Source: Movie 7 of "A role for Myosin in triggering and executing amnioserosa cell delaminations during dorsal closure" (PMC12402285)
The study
The authors film living Drosophila embryos during dorsal closure, when the epidermal sheets move towards the dorsal midline over the amnioserosa, an extra-embryonic tissue. Some amnioserosa cells leave the tissue basally (delaminate). They alter non-muscle Myosin activity in the whole tissue or in groups of cells.

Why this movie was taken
It is the whole-tissue test of raised Myosin activity. AS-GAL4 drives constitutively active Myosin Light Chain Kinase (ctMLCK) in the amnioserosa. One panel, dorsal view, inverted grey: dark signal is ECad:GFP, marking cell junctions. Confocal maximum-intensity projections. The printed clock runs from -40 to 172 min, about 2 min per frame; 0 min is when the two posterior spiracles first meet dorsally. Scale bar 10 µm.

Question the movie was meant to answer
When Myosin activity is raised throughout the amnioserosa, how many cells delaminate, and when and where, during closure?

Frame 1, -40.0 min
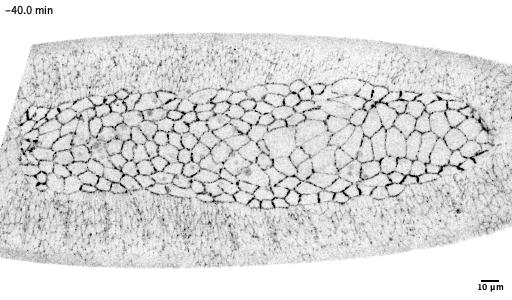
The amnioserosa is a single-layered sheet of flat cells covering the gap between the two lateral epidermal sheets. From other work, actomyosin contracts these cells' apices, often in pulses, and E-cadherin junctions carry the pull from cell to cell and out to the epidermis. A supracellular actomyosin cable at the epidermal edge, and later zippering at the canthi, help close the gap. A minority of amnioserosa cells delaminate: the apex shrinks, the neighbours close over it and the cell leaves basally. ctMLCK should raise Myosin light chain phosphorylation, and so contractility, throughout this tissue. The test is whether that makes more cells leave, or shifts when and where they do.

At -40 min the tissue is already much narrower than in the study's driver-only control: about 68 µm across its middle, against roughly 115 µm at the same clock time. That fits the precocious contraction and smaller apices reported for ctMLCK in this tissue (PMC3997421). The amnioserosa is a continuous mosaic of about 200 cells with no obvious holes, so it is holding together. Apical areas are very uneven: broad cells with thin ECad:GFP outlines lie beside clusters of small ones, and many small cells line the margins. ECad:GFP is thickest on short junctions there, perhaps because those contacts have shortened and concentrated cadherin. Uneven contraction could produce this mosaic, but so could pulsing or normal cell variation. One frame cannot tell a delaminating cell from a briefly constricted one.

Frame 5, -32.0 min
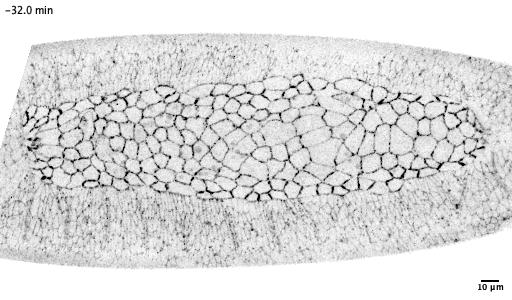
The amnioserosa cells are contracting and relaxing out of step, reshaping one another within minutes, while the tissue as a whole closes only slightly. The broad cells of the central-posterior region change most: their thin ECad:GFP outlines bend, straighten and shift, and some narrow apices widen again by -32 min. That reversibility fits actomyosin pulses, known from other work, so a brief constriction here cannot be counted as an exit. The large apices probably also stretch when neighbours pull on them.

One better candidate lies near one lateral margin, where neighbours taper toward a tiny apex with concentrated ECad:GFP. It stays small throughout while nearby cells change shape, which suits an early delamination, although a multicellular junction held under tension could look similar. It has not clearly disappeared.

The gap shortens slightly at its ends, but its mid-region has hardly narrowed, and the junctional network stays continuous. Raised Myosin activity has therefore not produced tissue-wide cell loss or tearing at this stage.

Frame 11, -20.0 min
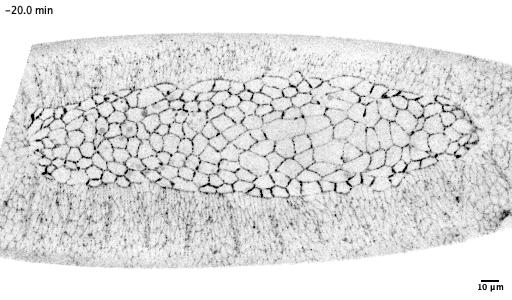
The amnioserosa keeps remodelling without wholesale cell loss. Its anterior cells change most, their bent, irregular outlines giving way to a more even mosaic of compact polygons by -20 min. Asynchronous contractions, probably strengthened by ctMLCK, could even out tension between neighbours this way, though a pause between pulses would look similar.

One cell just inside the posterior lateral margin completes a delamination. Its apex shrinks frame by frame from -32 min, is a thick ECad:GFP ring by about -24 min and a dense spot by -20 min, with its neighbours meeting around it and no open apex left. A projection of junctions alone cannot show the cell leaving basally, but the steady one-way collapse is what apical constriction before exit would produce. A second cell deeper in the posterior sheet has narrowed to a slit by -20 min and may be following. By contrast, a small, thick-outlined cell at the anterior margin persists throughout, so a small apex with concentrated cadherin does not by itself predict exit. Diffuse round spots within several anterior cells appear inside intact outlines and are not exits either.

Both canthi move slightly inward while the mid-region barely narrows, so closure remains slow and the sheet stays continuous.

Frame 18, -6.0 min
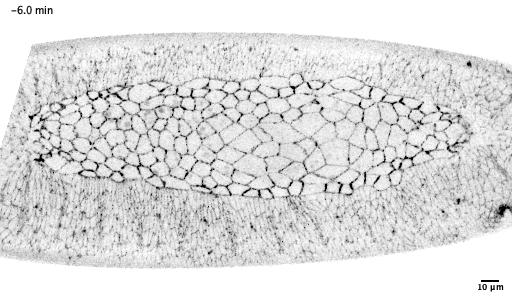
The amnioserosa is still contracting unevenly while the opening closes mainly from its ends. The anterior part narrows a little and the posterior canthus advances slightly, but the mid-region scarcely changes. Anterior cells keep trading apical area without a lasting collapse. Cells crowding the anterior canthus and nearby margins have small apices and thick ECad:GFP junctions, probably because the closing epidermis compresses them as they contract.

In the posterior sheet, a cell already pinched to a slit at -20 min closes by about -12 min and does not reopen; its neighbours join over the site. The sustained collapse makes this a well-supported single-cell delamination, away from the margin, though basal exit itself is not visible here.

The broad central-posterior cells remain large, with thin, shifting outlines. Since ctMLCK is presumably active throughout the tissue, this suggests that local geometry and the pull of neighbours also shape the response. Near one lateral margin of this region, junctions converge on a compact ECad-rich spot by -6 min, which needs to persist to count.

The diffuse spots in anterior cells come and go in different cells within minutes; they are probably yolk granules showing through from below, since the control movie has many similar ones. The sheet stays continuous, with no burst of cell loss before time zero.

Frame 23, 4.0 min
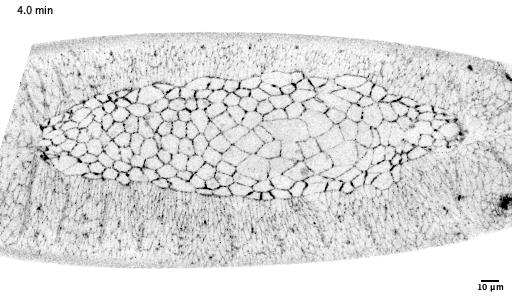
The opening is now shortening mainly from its anterior end. The anterior canthus moves several micrometres inward, the posterior one less, and the mid-region does not narrow. Epidermis closing around the anterior end, perhaps by early zippering, would explain this if tension from the contracting amnioserosa pulls the margin inward. Anterior amnioserosa cells crowd together as the canthus advances, yet most remain as small, intact polygons, so much of the shortening comes from packing and reshaping, not cell loss.

The clearest single-cell change is between the anterior end and the middle of the sheet. A cell still open at -6 min narrows to a wedge by about 2 min and to a slit between ECad-rich junctions by 4 min, while its neighbours bulge toward each other. It is a strong delamination candidate, but must disappear to count.

The central-posterior cells stay broad and keep shifting their outlines. The compact ECad-rich spot noted there no longer stands out by 4 min, and the junctions around it spread again, so I would not count it. The diffuse spots fade anteriorly and one appears posteriorly, again without cell loss. Passing time zero triggers no burst of exits.

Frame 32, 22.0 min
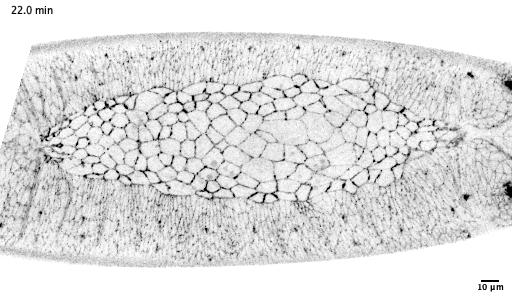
The two canthi are now tapering while the amnioserosa between them keeps its width, so closure is progressing as a change of shape at the ends. The blunt anterior end draws to a point, and the posterior tip narrows without clearly moving inward. Cells in both tips become slim and lengthen along the body axis. The converging epidermis, probably with early zippering, may be squeezing them; ECad:GFP at the posterior tip also blurs, as if those cells are being covered or tucked beneath the epidermis.

Two cells inside the sheet, between the anterior end and the middle, delaminate one after the other. The one already a slit at 4 min collapses to an ECad-rich point where its neighbours' junctions meet by 6-8 min, and they have joined across it by about 14 min. A nearby cell then pinches from about 14 min and is shut by about 22 min, leaving one thickened junction between its neighbours. Basal exit is out of view, but both collapses are one-way and involve single cells.

Near the posterior canthus, a knot of small cells at one lateral margin tightens into thick ECad-rich contacts by about 8-10 min. Larger neighbours then occupy the site, making this a probable delamination, perhaps of more than one cell. The central-posterior cells stay broad and thin-outlined. Exits remain scattered, with no tissue-wide wave despite ctMLCK.

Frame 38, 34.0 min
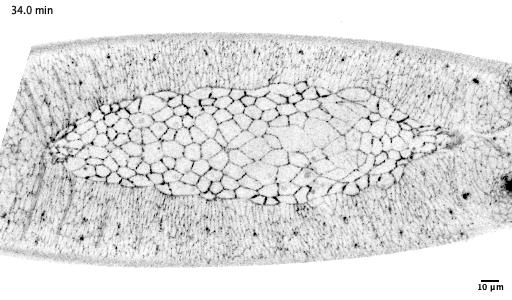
Two amnioserosa cells far apart delaminate in parallel. A small cell with thick ECad:GFP junctions, a few cell widths inside the anterior tip at 22 min, shrinks steadily to a compact spot by about 28-30 min and is gone by 32-34 min, with larger neighbours meeting over the site. Near the middle of the sheet, a cell with thin junctions, already small at 22 min, shrinks to a tiny diamond by 24-26 min and is replaced by about 30-32 min by a rosette, its neighbours' junctions radiating from one point. Both collapses are sustained, unlike the reversible area changes elsewhere, and suggest apical constriction followed by basal exit, although exit itself lies outside what this junction projection shows. The second has little ECad:GFP enrichment, so thick junctions are not needed for a cell to leave.

The anterior canthus holds nearly still until about 28-30 min, then moves inward by a few micrometres, crowding the tip cells into a tight cluster. One exit and the advance are close in time, but one event cannot establish cause. Near the posterior canthus, another small cell shrinks among blurred ECad puncta and may also be leaving.

The mid-region narrows only slightly, by about 4 µm. Central-posterior cells stay broad or become drawn out, still yielding to neighbours' pull. These are single cells leaving, not a wave.

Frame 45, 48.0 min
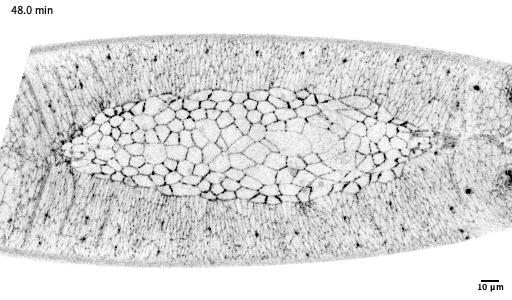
Closure is now shortening the opening from both ends. The anterior canthus barely moves until about 40 min, then advances by several micrometres. The posterior tip also retreats inward, leaving a blurred ECad:GFP streak where the epidermal sheets converge behind it. That suits zippering, with the last amnioserosa cells being covered or tucked under, but the projection cannot show their depth.

As the anterior canthus advances, slender tip cells pack into a tighter group with thick, punctate junctions, and the nearby epidermal grooves bend toward it. Some tip cells can no longer be followed; covering by epidermis could explain this as well as delamination, so I would not count them as exits. The small cells clustered at the anterior lateral margin trade shape but persist as a group, again showing that ECad-rich constriction need not end in exit.

The mid-region narrows only slightly, and central-posterior cells stay broad and thin-outlined. No exit as clear as the 28-34 min one occurs, so ctMLCK still produces no wave of loss.

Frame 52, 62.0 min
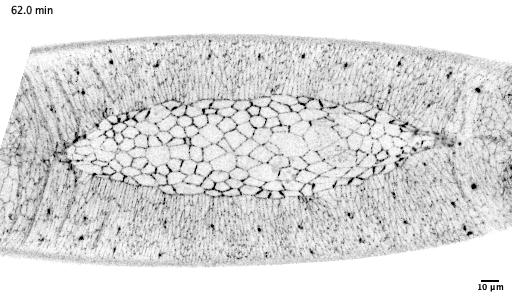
The lateral epidermis is now closing in across the middle of the opening as well as at its ends. The mid-region loses roughly a tenth of its width, about 7 µm, while both canthi advance little. Both flanks move in gradually and draw the opening into a smoother spindle. Contraction throughout the amnioserosa, aided by the epidermal cable, would explain this, though neither force is visible here.

Amnioserosa cells along the anterior lateral margin flatten into wedges with thick, shortened ECad:GFP contacts, so the edge probably takes up much of the narrowing by packing. Three cells at separate sites are shrinking at once and are delamination candidates that must disappear to count. Inside the anterior sheet, a narrow cell near the midline pinches between ECad-rich junctions from about 58 min and is nearly a slit by 62 min. Close to the anterior lateral margin, a small cell contracts into a thick ECad-rich ring. In the middle of the sheet, a kite-shaped cell with thin junctions narrows to a sliver. A cell near the first stays broad and rounded, and the central-posterior cells remain large.

Narrowing has therefore quickened without a visible wave of exits.

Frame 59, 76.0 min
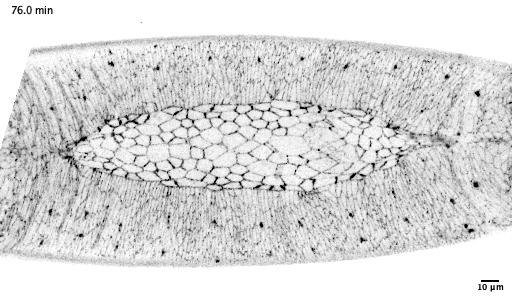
The opening is now closing across its width and from the posterior end together. The mid-region loses roughly 7 µm, continuing the faster narrowing, while the posterior canthus moves inward by about 10-15 µm, mostly late in the interval, and the anterior one by only a few. The epidermal sheets converge behind the posterior tip along a blurred ECad:GFP seam, which suits zippering. Tip cells are lost from view there, but they may have been covered rather than delaminated.

Three amnioserosa cells delaminate within a few minutes of each other at separate sites. The pinched slit near the anterior midline closes by about 66-68 min; the thick-junctioned ring near the anterior margin shuts to a dense spot at 66 min and is gone by 68 min; and the sliver in the middle of the sheet closes by about 68-70 min. None reopens, and neighbours meet over each site. They are not adjacent, so they look like three single-cell exits and not one event spreading. This is the densest group of exits so far, though three near-coincident events could be chance. Cells at the anterior lateral margins are squeezed into slivers with thick junctions, yet several persist, and a small ringed cell further inside shrinks without vanishing.

The broad anterior cell and the thin-outlined central-posterior cells remain large. Most narrowing therefore probably comes from contraction and packing of cells that stay.

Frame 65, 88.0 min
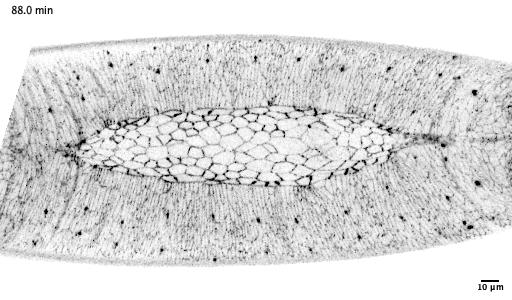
The opening keeps closing across its width, and the amnioserosa accommodates this without a clear new delamination. Both flanks move in gradually, taking about another 5 µm off the mid-region, and the canthi advance by only a few micrometres each, so the posterior end has slowed after its late surge. Behind the posterior tip, the epidermal sheets meet along a denser ECad:GFP seam and the tip sharpens, with its last junctions breaking into small puncta. That suits continued zippering, with tip cells probably being covered or tucked under.

Just inside the tip, the compact posterior cells persist as a mosaic, while those along both margins flatten into slivers with short, ECad-rich contacts. Packing at the edge therefore still absorbs much of the narrowing. The small ringed cell in the anterior sheet also survives, weakening it as an exit candidate. A compact ECad-rich spot in the central-posterior sheet lasts several frames, but no apex can be followed collapsing into it, so I would not count it.

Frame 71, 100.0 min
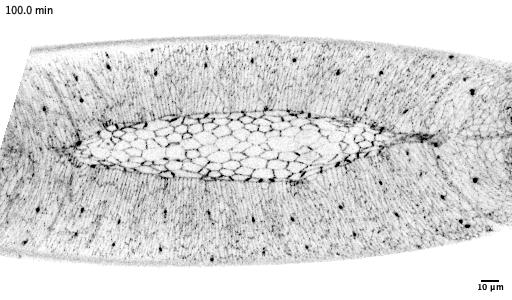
The amnioserosa keeps narrowing by contraction and edge packing, and one more cell leaves. The flanks take roughly another 4 µm off the mid-region at a steady pace. The posterior canthus advances a few micrometres relative to the nearby epidermis, while the anterior one hardly moves once drift of the whole embryo is allowed for. Behind the posterior tip, the blurred ECad:GFP seam persists, consistent with slow zippering.

In the anterior half, a cell or two inside one lateral margin, a small open polygon at 88 min shrinks to a slit by about 94-96 min and then to a single short ECad-rich contact by 98 min, with its larger neighbours meeting over it. This one-way closure is a well-supported single-cell delamination. At a corner in the posterior lateral margin, a polygonal amnioserosa cell stays open until about 94 min, then narrows between thickening junctions to a small wedge by 100 min. It is only a candidate, because advancing epidermis could be squeezing or covering it. On the opposite margin, cells are drawn into long slivers parallel to the edge, showing compression without obvious loss.

The small ringed anterior cell still persists, and the central-posterior ECad-rich spot loses prominence without a traceable collapse. Broad central cells remain, so exits stay sporadic under ctMLCK.

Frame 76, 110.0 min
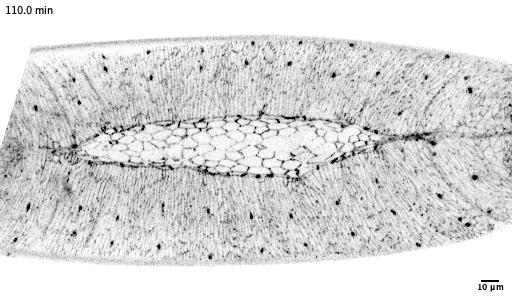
The amnioserosa is now narrowing unevenly, with the anterior half leading. There one flank draws inward and its margin becomes slightly concave, removing roughly 7 µm of width, against about 5 µm at the mid-region. Marginal cells along that flank, still separate wedges at 100 min, merge into a dense ECad:GFP double line by about 104-106 min. They are probably being flattened or tucked under the advancing epidermis, so I would not count them as delaminations. Both canthi advance a few micrometres behind lengthening seams, consistent with zippering.

Two anterior-half cells constrict on the other side of the sheet. One, well inside it, is a small ring at 100 min, shrinks to an ECad-rich spot by about 106-108 min and is replaced by meeting junctions by 110 min, a well-supported delamination. The other, near that anterior margin, becomes a thick ring by about 106 min and is nearly closed by 110 min, but has not yet vanished.

The posterior marginal corner stands out more sharply as the adjoining flank advances past it. Small cells still crowd it, so an exit there remains unproven. Junctions in the nearby broad central-posterior cells become darker and more bent, suggesting local contraction or buckling. No wave of loss appears.

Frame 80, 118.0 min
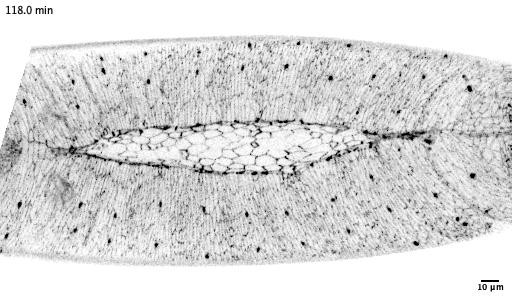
One amnioserosa cell completes a probable delamination near the anterior margin. The thick ECad:GFP ring that was nearly closed at 110 min can no longer be seen by about 112-114 min, and its neighbours meet over the site without a gap through 118 min. It follows within minutes of the exit deeper in the anterior half, but the two sites are several cells apart, so each again looks like a single-cell event, with basal departure lying below what the junctions show. By contrast, small rounded cells crowded along the adjacent edge persist as loops and slivers.

The flanks remove another 5 µm or so from the mid-region, slightly less anteriorly. The anterior tip sharpens as its margins converge, and the posterior canthus advances about 3 µm, consistent with slow zippering. The posterior marginal corner becomes shallower, but its small cells remain crowded there.

The dark, bent central-posterior junctions become less prominent by 118 min, suggesting reversible contraction or buckling. Near the tissue centre, a small cell gains thicker junctions and is a new exit candidate.

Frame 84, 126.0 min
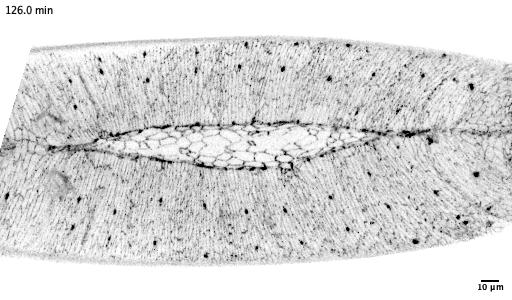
Closure shifts to the anterior end, where the epidermal margins converge over a further 7-8 µm or so into a longer, blurred double line of ECad:GFP. This is consistent with zippering, with slender tip cells probably being covered or tucked under, so their loss from view is not counted as delamination. The two lines stay separate, so the margins may be close without being joined, and the canthus itself may have advanced less. The anterior half narrows by about 4 µm and the mid-region by nearer 3 µm, while the posterior canthus barely moves. The rounded cells along the anterior margin compact into dense loops and puncta as the epidermis closes in.

The small central candidate keeps a tiny, thick-walled ECad loop in place of its open apex from about 120-122 min. That suits a delamination under way, but a buckled junction could look similar. Just anterior to it, a thin-outlined cell shrinks from about 120 min to a minute polygon at 124 min and to a blurred ECad:GFP patch by 126 min, a probable delamination. In contrast, the posterior marginal corner still holds small cells, one now a distinct thick-edged ring, so constriction there has not led to exit. Broad, thin-outlined central-posterior cells persist, and there is still no wave of loss under ctMLCK.

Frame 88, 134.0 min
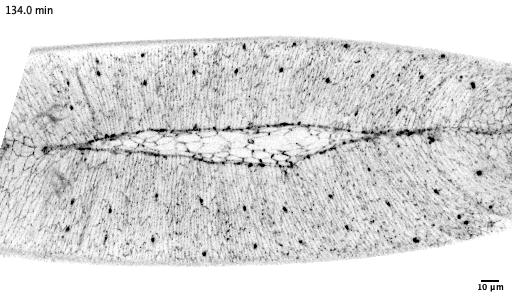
The amnioserosa keeps narrowing while its thick-edged marginal cells collapse. The flanks take roughly 4 µm off both the anterior half and the mid-region, and the posterior canthus advances by perhaps 5-10 µm behind a denser ECad:GFP seam, consistent with zippering and covering of the last tip cells. The anterior canthus gains nothing once drift is allowed for, and a thin slit still shows between the two ECad:GFP lines there.

At the posterior marginal corner, the ringed cell is still open at 126-128 min but compacts to a dense spot by about 130 min and stays closed. It is a probable delamination, although advancing epidermis could have squeezed or covered it; neighbouring junctions thicken too.

The central candidate persists as a tiny ECad-rich loop, so it has not exited. Beside it, the blurred patch left by the cell that shrank by 126 min lingers with no apex reopening, as debris or a cell sinking below the junctions might. Further anterior, a curled junction shrinks and disappears by 132-134 min, which could be an exit or a buckle relaxing. Possible exits remain scattered, without a wave under ctMLCK.

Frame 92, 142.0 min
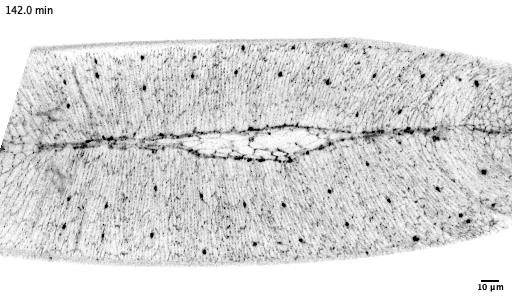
The anterior amnioserosa is now being closed over rapidly, as the two epidermal margins converge along a long stretch. There the exposed strip shrinks from roughly 12 to 5 µm wide, while the mid-region loses only about 3 µm. The junction mosaic remains readable at 136 min, then flattens and blurs from 138 min, and by 142 min broken ECad:GFP puncta lie between two still separate margins. The clearly exposed tissue therefore shortens by some 40-50 µm anteriorly, although the margins have not fused throughout. Many cells fade together without individual apices collapsing, so they are probably folding or being tucked beneath epidermis, not delaminating one by one. This fits zippering assisted by contraction, though depth is not visible.

Posteriorly, the canthus advances by perhaps 10 µm. The central ECad-rich contact persists, so that candidate remains unresolved, and small thick-edged cells still crowd the posterior marginal corner. Broad central-posterior cells show only sparse, faint outlines, limiting further counts. No new exit can be confirmed.

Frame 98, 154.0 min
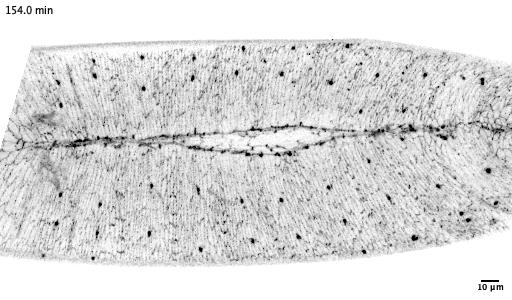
The epidermal flanks keep drawing together over the remaining amnioserosa, and the mid-region narrows by another 3-4 µm. Most of that comes from the flank carrying the posterior marginal corner, while the opposite margin barely moves. As this flank advances, the corner's small thick-edged cells flatten into a line of ECad-rich puncta along the edge. They are probably being compressed or tucked under, so I would not count them as delaminations.

Anteriorly, the two margins draw closer and parts of the double ECad:GFP line consolidate into a denser seam. A narrow pale slit persists nearer the opening, so epidermal joining there is probably incomplete. The posterior canthus scarcely advances.

The central ECad-rich contact nears one margin by about 146 min and cannot be separated from it by 154 min. It may have left or been swept to the edge, and stays unresolved. The exposed cells show only faint junctions, so a missed exit is possible, but no wave of loss accompanies this late closure under ctMLCK.

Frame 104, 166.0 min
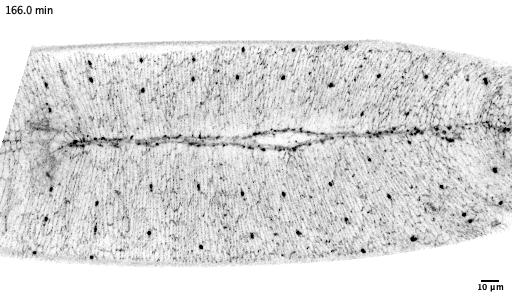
The two epidermal flanks close over most of the remaining amnioserosa, chiefly from the anterior side. The clearly exposed strip shortens from about 80 to 40 µm. Its anterior end accounts for roughly 30 µm of that, as the margins draw together there progressively and the pale space between them closes most obviously from about 160 min. The posterior end advances by nearer 10 µm. Both flanks move in, taking about another 5 µm off the widest part. ECad:GFP still forms a broken double line over much of the newly narrowed stretch, so the margins are close but probably not fully joined.

The last visible amnioserosa junctions, bunched beside the posterior marginal corner, flatten against the edge by about 162 min. They leave an almost featureless exposed space at 166 min, although a sheet may still lie there, too faint or too deep to resolve. This group loss fits folding or tucking under better than single-cell exits, so I count no new delamination. Epidermal junctions fan from the corner, perhaps marking local pull. Late covering now masks any remaining exits under ctMLCK.

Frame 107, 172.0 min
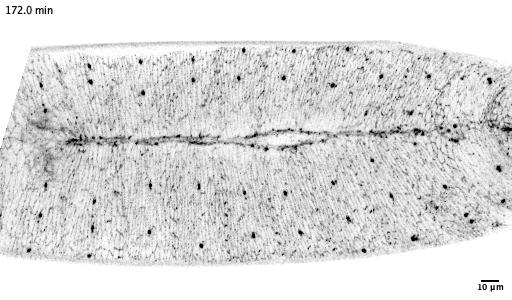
Closure is nearly finished, and the last opening is still there when the movie ends. Its widest part narrows by another 1-2 µm, to roughly 9-10 µm, about the pace of the preceding minutes. In the study's control movie the epidermal margins had met along the whole midline by about 138 min on the same clock, so this embryo finishes late although it started narrow. The posterior marginal corner flattens into a smoother curve and the epidermal junctions that fanned from it become less prominent, suggesting that a local pull is easing. The most anterior part of the double ECad:GFP line tightens into a seam, consistent with continued zippering, but two margins remain distinct nearer the opening. Epidermis toward both embryo ends shifts outward slightly, perhaps through tissue extension or embryo movement.

No amnioserosa junctions can be followed inside the opening, so further exits cannot be excluded. Over the movie I count about twelve well-supported single-cell delaminations, two posterior and the rest in the anterior half or near the middle, spread from -24 to 114 min, plus several probable ones. Raised Myosin activity thus produced scattered exits and no tissue-wide wave; one embryo cannot say whether it changed their number.

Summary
The amnioserosa contracts while the epidermal flanks advance and meet at the canthi. ECad:GFP junctions keep the sheet continuous and let contracting cells deform their neighbours, though Myosin and force are not visible here. At -40 min the tissue is already narrow, about 68 µm across against roughly 115 µm in the study's control, which fits the precocious contraction reported for ctMLCK (PMC3997421). To about 48 min the opening mainly shortens and tapers at its ends, its mid-region falling only to about 63 µm while cells change area reversibly and out of step. From about 50 min the flanks close across the whole width, to roughly 43 µm at 88 min and 25 µm at 126 min. Marginal cells flatten into slivers with thick junctions, so packing and contraction of cells that stay probably account for most narrowing. From about 136 min, anterior cells blur together as the margins converge, suggesting folding or covering by epidermis, probably with zippering. At 172 min a gap about 9-10 µm wide remains, although the control margins met by about 138 min. Early contraction followed by slow closure matches the report that ctMLCK cells contract more slowly than wild type from about 40 min after contraction starts (PMC3997421).

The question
About twelve of some 200 cells delaminate clearly, one at a time. Two are posterior, closing at about -22 and -12 min. The rest lie in the anterior half or near the middle, closing at about 8, 22, 32 (two), 68 (three), 98, 109 and 113 min. Several more are probable: a posterior marginal knot at about 8-10 min, small cells near both canthi and in the anterior sheet between about 24 and 44 min, a central cell at about 126 min and a posterior corner cell at about 130 min. Exits are therefore scattered through closure, with at most a loose group near 68 min and no tissue-wide wave. The total is a minimum: basal departure is hidden, margins are crowded, and junctions fade after about 136 min. In the control movie I can follow at least six clear exits in the anterior and middle sheet between about -6 and 66 min, a similar order, but yolk and gut hide others. One embryo each cannot show whether ctMLCK changed the number, timing or position.

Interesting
1. Central-posterior amnioserosa cells stay broad and thin-outlined, and the last gap lies in roughly that region. They may contract less or yield more, slowing closure there. The persistence is clear but the link is a guess. Imaging Myosin and driver expression, with laser cuts across the region, could test it.

2. A corner in the posterior lateral margin persists from about 88 to 166 min beside small, thick-edged amnioserosa cells. The epidermis at that site already carries a dense, fanning patch of junctions before time zero, so the irregularity predates the corner. The marginal cells may hold the edge back, or the epidermal cable may be uneven there. I am moderately sure of the corner but unsure of its cause. Ablating those cells, or imaging cable Myosin, would separate these.

3. The epidermis gains ECad-rich spots, scarce at -40 min and later in repeated rows. They are probably developing sensory organs, though a marker is needed. In the control movie they also fill in by about 50 min, yet closure finishes over 30 min sooner, so late closure here is probably not a general developmental delay.

